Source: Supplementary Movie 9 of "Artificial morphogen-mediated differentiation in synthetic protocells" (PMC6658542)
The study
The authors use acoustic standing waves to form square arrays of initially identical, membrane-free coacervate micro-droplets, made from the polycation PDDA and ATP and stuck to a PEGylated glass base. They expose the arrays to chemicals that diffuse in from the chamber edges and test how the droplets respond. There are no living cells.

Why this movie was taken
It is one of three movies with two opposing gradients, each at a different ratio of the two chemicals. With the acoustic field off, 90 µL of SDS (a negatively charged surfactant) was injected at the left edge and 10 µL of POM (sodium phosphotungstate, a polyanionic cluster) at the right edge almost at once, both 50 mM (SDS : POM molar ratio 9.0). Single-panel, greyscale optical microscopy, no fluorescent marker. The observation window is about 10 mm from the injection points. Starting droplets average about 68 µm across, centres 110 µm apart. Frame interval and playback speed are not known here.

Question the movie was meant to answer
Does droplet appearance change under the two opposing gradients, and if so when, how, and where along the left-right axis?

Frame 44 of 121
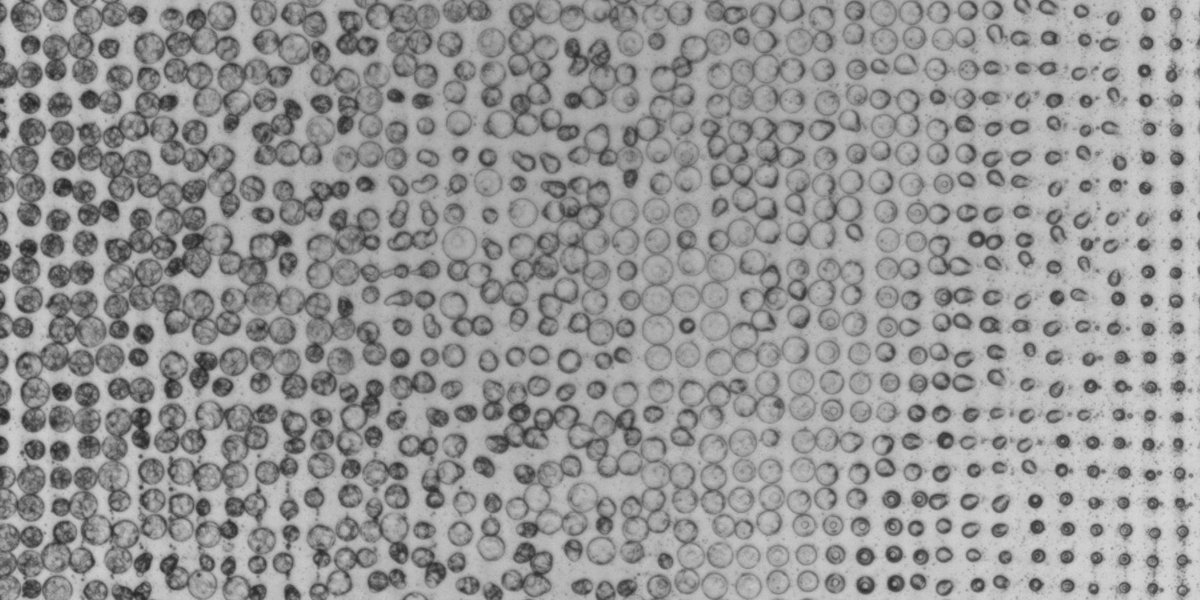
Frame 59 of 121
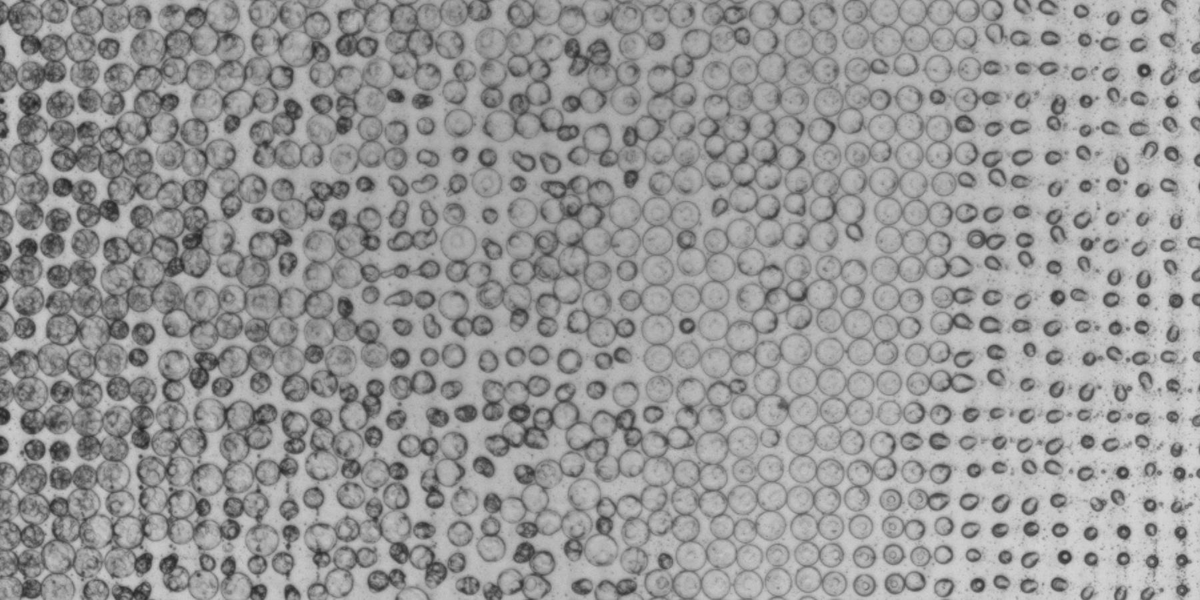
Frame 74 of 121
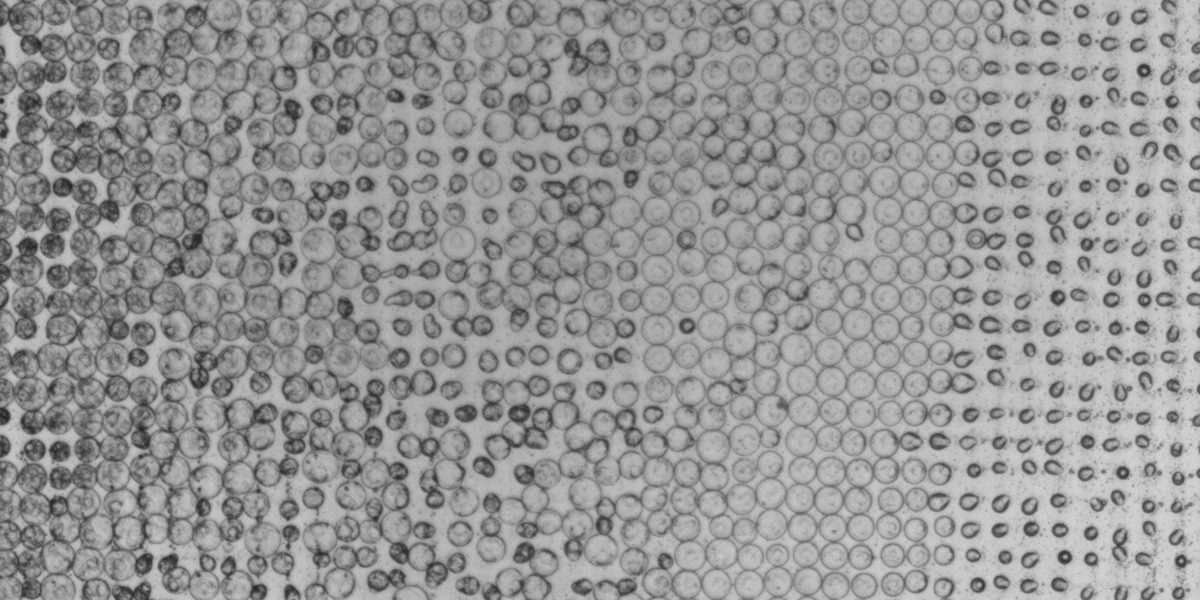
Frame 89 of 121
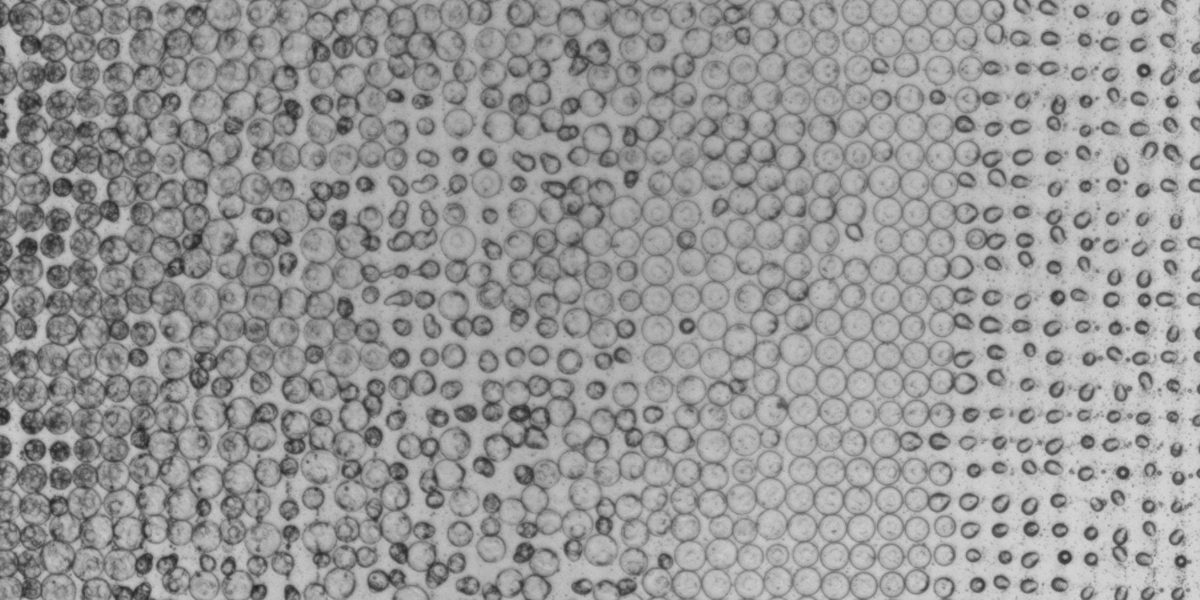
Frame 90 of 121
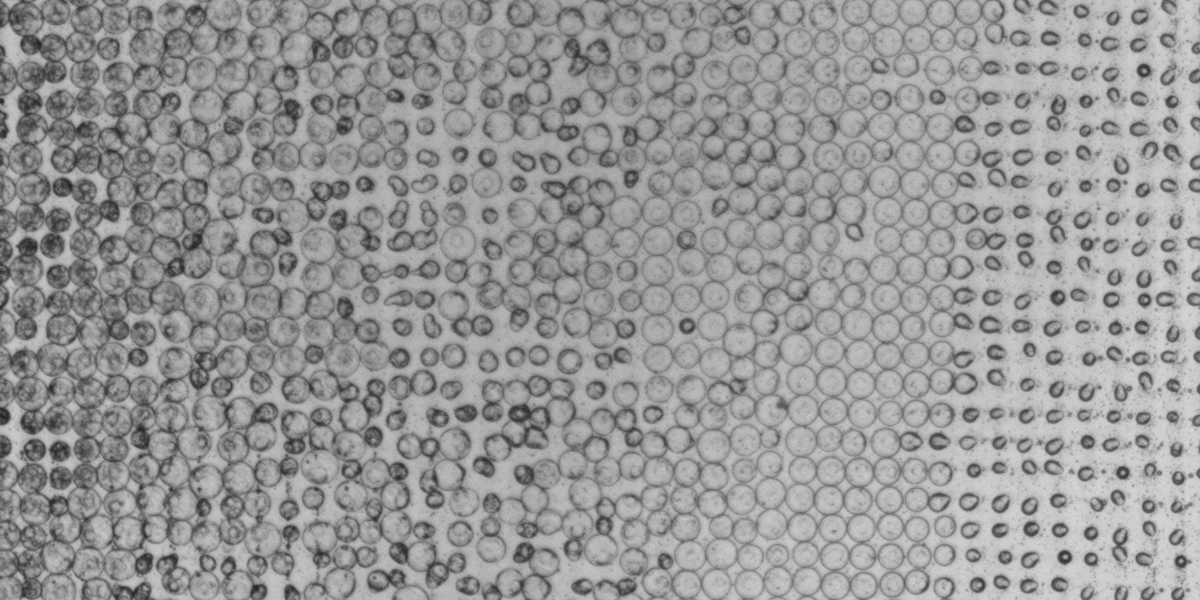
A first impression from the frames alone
Swelling switches across one or two columns and the border then stays fixed. Frames: thin-walled bodies that nearly fill their lattice spacing sit directly beside small, thick-rimmed teardrops or rings. The border is sharp by frame 59 and hardly moves to frame 121. Established: diffusion of two small solutes over millimetres gives smooth concentration profiles. Inference: the droplets turn a smooth SDS:POM profile into a two-state outcome, through a threshold composition, cooperative binding or an irreversible skin-setting step. According to the notes, starting sizes on the two sides differ by only a few per cent.

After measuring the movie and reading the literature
Droplet swelling stops at a sharp fixed line
Under two opposing chemical gradients, neighbouring and initially similar droplets end up either about 2.5 times wider or almost unchanged, and the changeover takes only one or two columns and then stays put; the authors already draw and plot this line as a border between two vesicle types.

The border is real. In the last frame of Movie 9, large thin-walled droplets that almost fill their 29 px lattice spacing stand beside small thick-rimmed teardrops. Rim circles fitted to 214 lattice droplets give plateaus of 27 and 11 px, a 10-90% width of 1.5 columns and a centre 80% of the way across. Sizes near the border fall into two groups with few between, though the border column itself is a mixture. The line creeps another 0.4 column after frame 59 and stops by about frame 90. Other fits, which missed droplets or counted gaps, gave wider borders of up to 5.9 columns; I trust the lattice-anchored one because its overlay matches the image. Starting size does not predict fate at the border (r = -0.08, n = 42).

The border repeats in 1 of 4 other movies: Movie 8 (ratio 2.3), sharp by eye, with a less certain width. It is absent in Movie 10 (1:1) and Movie 6 (POM alone), and by eye only in Movie 7 (SDS alone).

What is seen is a late, slow swelling on the left, between about frames 44 and 90, that does not happen on the right. What causes the line is untested. A composition threshold fits best: the authors' uniform baths give hybrid vesicles at 7:3 and balloons at 5:5, and they state that SDS acts only above its critical micelle concentration. But no local concentration was measured, their bath images do not show a size jump, and contact between neighbours caps the upper size. Bistability was not tested.

An early skin fixing the outcome is a live rival. Of 20 off-round droplets near the line, 12 later swelled, 2 did not and 6 were lost, while 20 of 20 further right stayed small. Tracking was poor, and the off-round score also picks up droplets that are not yet balloons, so this only weakens the rival.

The paper already reports the finding. Fig. 3f draws a dashed line here, Fig. 3i plots the crossover near 3.9 mm, and SI Fig. 32 maps a steady edge over time. Only the numbers for jump, width and creep are additions. SI Figs 30, 31 and 33-37 and the Source Data were not opened as images, and no calls remained. A genetic system with a sharp stationary boundary from opposing signals is known, PMC7608687. Low novelty.

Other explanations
Irreversible skin-setting decides fate, about 20%. For: right-side balloons formed early and stayed small (20 of 20 off-round droplets in columns +2 to +4); the paper calls the forms irreversible. Against: 12 of 20 off-round droplets in columns -3 to +1 later passed 19 px, 2 did not, 6 were lost. That test is weak (see novel case).
Crowding or contact effects as the cause, about 5%. For: droplets touch and are size-capped. Against: swollen and small droplets sit side by side with free space to the right.
Starting-size threshold, about 3%. Against: r = -0.08, n = 42.
True bistability or hysteresis: not testable here; no evidence for it.
Imaging or segmentation artefact, under 2%: plain by eye.

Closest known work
PMC6658542 (source; opened): the nearest result. Same border, drawn, named and plotted as population fractions. Left over as new: only the numbers for size jump, width and late creep. PMC7608687 (opened by passages): E. coli mutual-inhibition circuit in antiparallel diffusing signals gives a sharp stationary boundary, with bistability tested; differs in being genetic. Abstracts only, not opened: PMC6941959 (POM coacervate vesicles), PMC7290156 (toggle-switch stripes).

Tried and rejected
Threshold plus watershed: failed on touching thin-walled droplets. Free ring detection: filled with gaps between droplets, its fits (2.2 columns in Movie 9, 12.4 in Movie 8) discarded. Lumen-only fits: unstable late in Movie 9. Lattice-anchored rings chosen because the overlay was good in Movie 9; it was poor in Movie 8. Starting size as cause: rejected. Movie 7 measurement failed. Five literature searches found no other report of this border.

